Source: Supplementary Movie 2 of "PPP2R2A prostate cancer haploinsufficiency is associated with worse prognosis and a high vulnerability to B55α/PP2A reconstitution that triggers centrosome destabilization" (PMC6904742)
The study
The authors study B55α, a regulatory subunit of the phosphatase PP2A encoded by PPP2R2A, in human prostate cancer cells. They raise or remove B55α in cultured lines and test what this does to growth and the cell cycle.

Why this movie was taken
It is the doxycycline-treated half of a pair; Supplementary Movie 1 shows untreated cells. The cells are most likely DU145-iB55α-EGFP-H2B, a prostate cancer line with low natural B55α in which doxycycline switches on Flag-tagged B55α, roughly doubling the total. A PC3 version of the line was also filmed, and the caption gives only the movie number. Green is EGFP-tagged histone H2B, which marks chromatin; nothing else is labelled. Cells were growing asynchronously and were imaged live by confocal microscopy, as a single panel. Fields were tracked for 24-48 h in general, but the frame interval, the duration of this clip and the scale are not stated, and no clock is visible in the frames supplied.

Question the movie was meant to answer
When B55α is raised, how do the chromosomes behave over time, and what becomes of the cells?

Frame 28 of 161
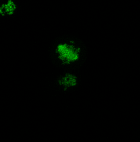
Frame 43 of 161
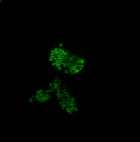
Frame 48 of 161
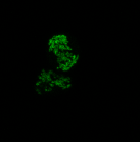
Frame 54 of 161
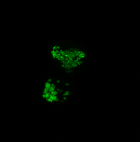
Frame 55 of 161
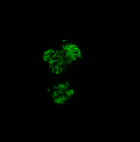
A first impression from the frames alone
Chromosome groups spread far apart and are then gathered back into one mass, like a reversible anaphase-scale excursion. Seen: at frames 38-43 separate clusters, some joined by strands, span clearly more than the long axis of the neighbour's earlier interphase nucleus; by frame 51 the chromatin is one compact mass. Known: a rounded mitotic cell normally confines its chromosomes, and ordinary anaphase is not followed by regathering. Inference: the cell may be unusually large or elongated, or spindle poles may separate and collapse. A speculative B55α link is that extra phosphatase permits some anaphase-like spindle or cortical changes while cyclin B and condensation persist, uncoupling movement from exit. Cohesion fatigue on an unstable spindle is the leading alternative.

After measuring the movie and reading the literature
Arrested dividing cell stretches, then gathers its chromosomes
In one of two filmed cancer cells stuck in division, the chromosomes spread into a long branched string and drew back together, once modestly and once widely, before the cell died; why this happened was not tested.

First, what is missing. The movie has no cell outline, no spindle label, no z-stack and no long-arrested cell without raised B55α. The cause of what follows is therefore untested, and it was seen in 1 of 2 tracked cells.

The observation is real. In the lower cell, chromosome groups extend into a chain or Y and later return to one compact mass. Matching frames to Fig. 4D gives about 15 min per frame, so the main excursion lasts about 3 h within an arrest of at least 16 h.

Median span is 26 px as a plate, 50 px at frames 38-45 (up to 71 px at frame 35) and 29 px at 49-57. Daughters in the untreated movie reach 43-56 px, so 'anaphase-scale' is fair. Summed signal is similar stretched and regathered, while brightness rises as area shrinks, which indicates redistribution. A brighter third cell is an unlikely source.

Two corrections. The cell was already stretched at frames 11-24 (38 px), so this is a second, larger episode; the narrowing between them is largely loss from the section. And the cell is out of plane at 31 and 36, so the start was not continuously seen.

My preferred reading is scattering on a failing spindle plus transient loss of roundness. A faint haze around the chromatin is high at frames 1-5, low in both stretches and high again at 52-54, and falls as span rises. The evidence against is substantial. Haze is low at 48-51 and 59-61 with compact chromatin, the upper cell loses haze late without the excursion, and haze between the clusters is raised at 42-45. I give this reading about 45%. Pole separation and collapse, or a turning array in a thick section, remain open.

The paper covers much of this. It states that chromosomes are pulled in multiple directions for hours before death without cytokinesis, reports multipolar spindles, and draws an elongated mis-segregating cell. Suppl. Fig. 7C pictures a stretch and return in 1 of 2 cells under Dox plus ZVAD, without remark in the text read. Fig. 4D skips the frames in question.

The nearest known result is chromosome scattering after prolonged metaphase (PMC3149067). Drug-induced shape failure that displaces chromosomes is also known (PMC12750452). What may remain is the wide excursion with regathering in one cell. Neither of two control divisions viewed shows it, but neither was arrested.

Verdict: real, partly in the source, a single new case of a known kind; no specific B55α effect is shown.

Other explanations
1. Poles or a multipolar spindle separate and collapse, with shape following passively or unchanged: about 27%. FOR: Y arrangement (frames 42-43); paper reports more than two pericentrin foci in over 20% of cells, with multipolar spindles. AGAINST: poles unseen; the haze-span relation, though weak, points to shape. It overlaps with the best explanation.

2. Turning of a fixed array or focus drift: about 18% as main cause. FOR: the cell vanishes at 31 and 36; signal at 26-30 is 8 against 23, so most of that narrowing may be loss from the section. A tilted array inside a thick section could be compact, bright and equal in signal, which would mimic regathering. AGAINST: 50-71 px exceeds the rounded cells here, and the compact state persists over many frames and orientations.

3. Outlying clusters from another cell: about 6%. FOR: they appear after a near-gap at 31-33, as a third mitotic cell leaves the top-left corner. AGAINST: that cell is brighter (p90 mostly 115-144, falling to 87-104 in its last edge-clipped frames, against 63-73); the clusters match the lower cell before the gap, are joined by strands and leave one mass with similar signal.

4. Abortive cytokinesis or anaphase with regression: about 4%. FOR: separated lobes at 35, 37 and 41. AGAINST: often three or more unequal groups, granular chromosomes, no nuclei; paper states death without cytokinesis.

Cohesion fatigue is compatible with the best explanation and rival 1; sister pairing is not resolved, so it is neither shown nor excluded.

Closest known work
NEAREST: PMC3149067 (opened in part): chromosome scattering after extended metaphase by five perturbations, with spindle rotation, later extra poles, and 10-25 h persistence until exit or death. Same: plate, scatter, long arrest, death. Differs: HeLa and RPE1, no raised B55α. LEFT AS NEW: a wide excursion with regathering, in one cell; I found none in the passages read.

PMC6904742 (source, opened in part): same cells, multidirectional pulling, elongated cell in the model, and one pictured stretch and return under ZVAD; regathering not described.

PMC12750452 (opened in part): vinblastine plus Aurora B inhibition makes mitotic RPE1 cells bleb and stretch, carrying chromosomes from the main mass. Same: shape failure displaces chromosomes. Differs: drug-induced, no raised B55α.

PMC3492190 (opened, keyword passages): cohesion fatigue under proTAME; no reversal found there.

PMC3763371 (not opened, search abstract only): Ect2, a CDK1 substrate in mitotic rounding; a lead for a B55α link, not a test.

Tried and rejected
Third cell as source: judged unlikely on brightness and signal. Loss of signal as the cause of regathering: rejected for 38-45 against 49-57, accepted for much of the 26-30 narrowing. Glare as the whole cause of the haze change: rejected, as the relation holds among dim frames.

Large round cell containing the Y: not settled. Haze inside the hull is below that outside at 38-40 but above it at 42-45 (frame 44: 1.53 against 1.03), and is 0.4-0.5 of the upper cell's band at 38-42 but 0.7-0.8 at 43-45. An earlier wording of mine ('only slightly higher') understated this.

Haze as a specific marker of stretching: weakened, because the upper cell also loses haze late without stretching further. Duplicate or spliced frames: none evident. Saturation (255) affects frames from about 65 only.

